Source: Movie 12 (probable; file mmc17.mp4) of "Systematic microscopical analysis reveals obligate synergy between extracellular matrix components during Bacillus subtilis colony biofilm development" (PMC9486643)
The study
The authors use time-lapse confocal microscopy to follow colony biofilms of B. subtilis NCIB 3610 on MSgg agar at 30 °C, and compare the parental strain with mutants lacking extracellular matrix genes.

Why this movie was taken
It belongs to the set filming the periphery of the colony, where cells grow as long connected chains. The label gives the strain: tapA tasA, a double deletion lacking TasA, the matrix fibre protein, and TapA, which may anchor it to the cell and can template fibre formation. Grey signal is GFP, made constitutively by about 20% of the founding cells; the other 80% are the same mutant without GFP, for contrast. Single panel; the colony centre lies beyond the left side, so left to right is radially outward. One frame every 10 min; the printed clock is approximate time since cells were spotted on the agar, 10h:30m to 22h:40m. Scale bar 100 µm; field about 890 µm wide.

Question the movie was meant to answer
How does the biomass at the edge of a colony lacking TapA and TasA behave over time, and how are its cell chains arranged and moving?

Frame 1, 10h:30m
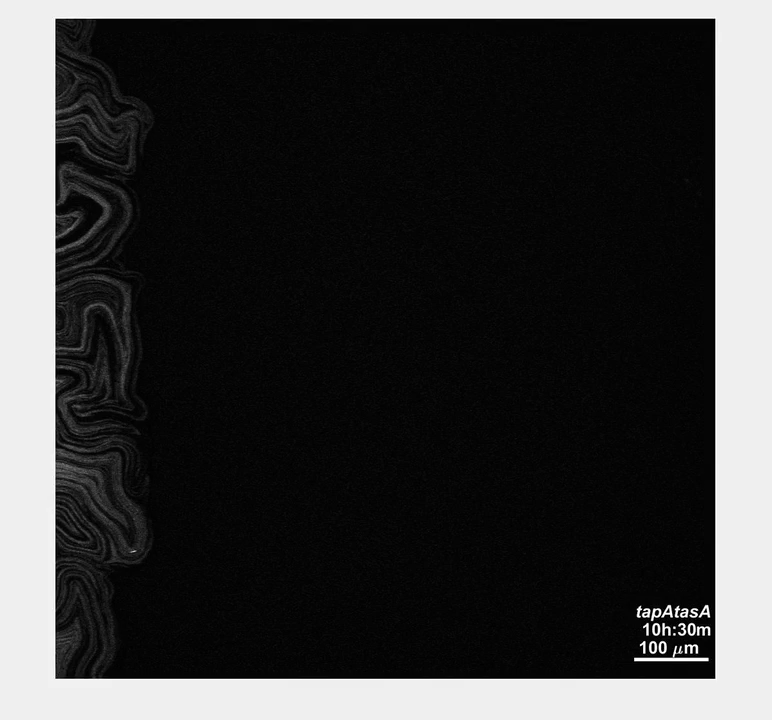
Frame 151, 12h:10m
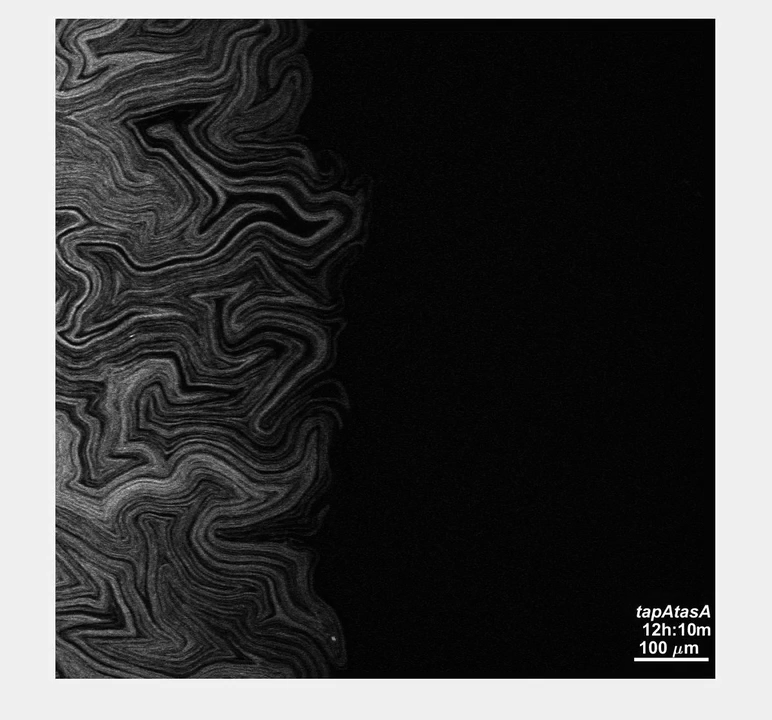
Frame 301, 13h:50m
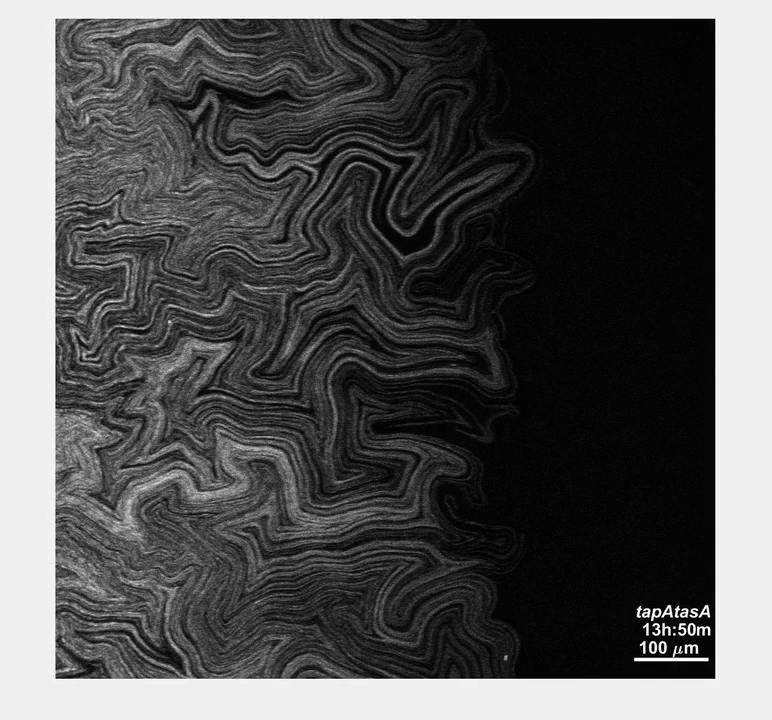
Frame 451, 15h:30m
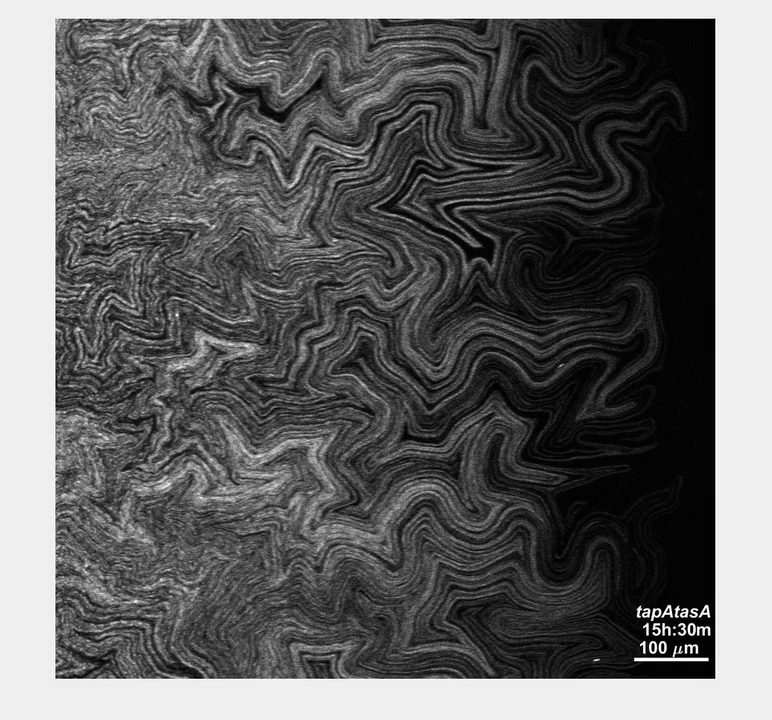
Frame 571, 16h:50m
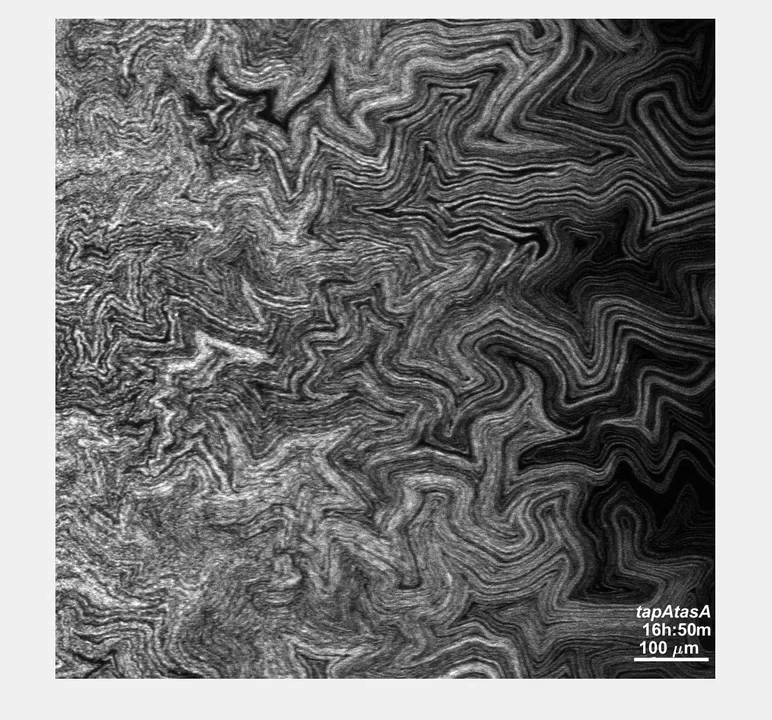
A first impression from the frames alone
One dark domain appears to be drawn out by the growth gradient and gives rise to both the deep clefts and the outer pocket. Seen: at 10h:30m a compact dark-core lobe lies within about 100 µm of the inner field margin. Its inner end then stays nearly in place while its outer end rides with the front. By 13h:50m one dark, bright-bordered track seems to run from the inner jagged cleft (about 150-200 µm into the field) to the V near the front (about 450-600 µm in). After 16h:50m only the two ends stay obviously dark. The notes treat the deep clefts and the outer pocket as separate objects. Inference: they are two ends of one folded lineage or gap, so this domain works as a natural strain gauge. It would show that a domain spanning the boundary between arresting and flowing biomass is stretched severalfold and thinned until its middle is hard to see. Lineage patches at a chain-forming edge could then become disconnected without any mixing or invasion.

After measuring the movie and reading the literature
Two dark patches began as one folded region
At the edge of one spreading bacterial colony, two dark patches that end up hundreds of micrometres apart began as pools joined by a dark channel around the tip of a bright fold of cell chains, and that channel faded as the fold closed on it, although a complete cut was not shown.

First, what was not shown. In the single domain followed, the neck never became as bright as an intact strand (0 of 10 comparable time points), so a complete cut is unproven. No clear repeat was found in three other edge movies, and one tapA pocket followed did not split. Stretch was not tested against the local velocity gradient.

A B. subtilis colony without TapA and TasA spreads as a sheet of connected cell chains. One in five founders is green, so chains form bright bands around dark regions. The first reader proposed that a compact dark lobe is drawn out by the growth gradient, becoming a deep cleft left behind and a pocket carried outward.

The common origin holds. At 10:40-11:30 an upper dark pool and a core are joined by a channel rounding the tip of a bright Y-shaped fold, with one bordering strand along the inner side. Points placed on this path and carried by optical flow remain on the visible bands to about 13:50, ending in cleft and pocket.

The description needs correcting. The pools were already distinct at 10:30, and the cleft's outer wall is another bundle. The inner end advances about 150 µm in three hours, against at least 350 µm for the outer end, and slows only afterwards. The apparent single track at 13:50 crosses a bright vertex; the tracked path doubles back round the fold.

Fading starts at the neck, whose relative brightness rises from 0.12 to 0.47 between 10:50 and 13:30, with small reversals. The core keeps a width of 22-25 µm until 13:50. After that its area falls by two thirds and its inner arm fades, which does favour part of the reader's account. Core and channel each lengthen nearly four-fold by 13:50, but the outer track lags the visible dark core, so the core figure is a lower bound. Wild-type chains divide every 54 min and this mutant is comparable, allowing about ten-fold. Growth alone could suffice; that is inference and does not exclude pulling.

The movie is a maximum projection, so a faded neck may be an overlaid one. Both pools start as dark as bare agar, so a gap cannot be told from unlabelled cells.

The paper plots landmarks falling behind or catching up with the front in this mutant but, in what was read, follows no dark domain. Growth-buckled clonal boundaries in E. coli and folding of chaining B. subtilis are published. This is one modest example of known mechanics.

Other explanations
A. The reader's version, stretching by a velocity gradient that thins the middle until it is hard to see (0.2 as the main account; compatible with part of mine). For: the ends move at different speeds, 353 vs 148 µm in 3 h; the core arm lengthens faster than the channel after 12:30; core area drops and its inner bound retreats after 13:50. Against: contrast is lost first at the pre-existing neck; core width is nearly constant to 13:50. The decisive test, stretch along the domain against the local velocity gradient, was not run: flow inside the dark core is interpolated and slips at the outer end.

B. Two independent objects (0.03). For: separated by a bright strand at f1, different outer wall. Against: open neck and shared border strand at f15-f91.

C. Projection or overgrowth hides a persisting channel (about 0.3 as contributor, not exclusive). For: maximum projection; cleft floor rises 3.2→12.5; neck still below strand brightness. Against: border strands converge side by side (by eye). Needs the z-stacks.

D. The dark region is an empty or fluid gap, not cells (about 0.35, unresolved, not exclusive). For: grey level equals bare agar. Against: core area grows about 1.5x from f121 to f301, in the lower range of neighbouring patches (mostly about 1.0-1.6x per 90 frames); 80% of founders are GFP-free, so dark chains are expected.

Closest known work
Nearest: PMC6170782 (passages opened), E. coli clonal domains. Elongating aligned cell files buckle and fold, giving jagged, fractal-like lineage boundaries; adhesion lengthens them. Same: growth-driven folding and elongation of domain edges. Differs: E. coli with engineered adhesion; in the passages read, no neck closing within one domain.

PMC6533293 (passages opened): chaining B. subtilis 168; localized buckling, edge instability, large-scale folding, dark kink bands between domains. Same: folding mechanics. Differs: no lineage connectivity in the passages read.

PMC4403855 (passages opened): chain bundles form folding loops at the colony edge; tasA loops smaller with more folds; some chimeras segregate. Differs: no tracked domain fate in the passages read.

PMC9122948 (title and opening only): founder configuration sets spatial structure.

Left as new: one tracked example of two dark pools joined by a neck that fades as a hairpin closes on it.

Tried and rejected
- Tests needed but not run: second colour and z-stacks (not in the movie); stretch against local velocity gradient; a count of necks across many domains; forward-backward check of the flow.
- My earlier claim that core and channel elongate equally: withdrawn, because the outer track lags the visible dark core by about 80 µm at f301.
- Threshold connected-component linkage: leaked into bare agar at f31-f75.
- First minimax run: several seeds were bright and the f241/f271 paths detoured round the rim; replaced by a boxed version with a strand control.
- First front measurement saturated at the frame edge; redone.
- Late tracking by minimum brightness: the pocket minimum jumps between places.
- mmc13: early bslA film.
- Literature searches returned nothing on neck closure within a chain-forming domain; they cover titles and abstracts only.

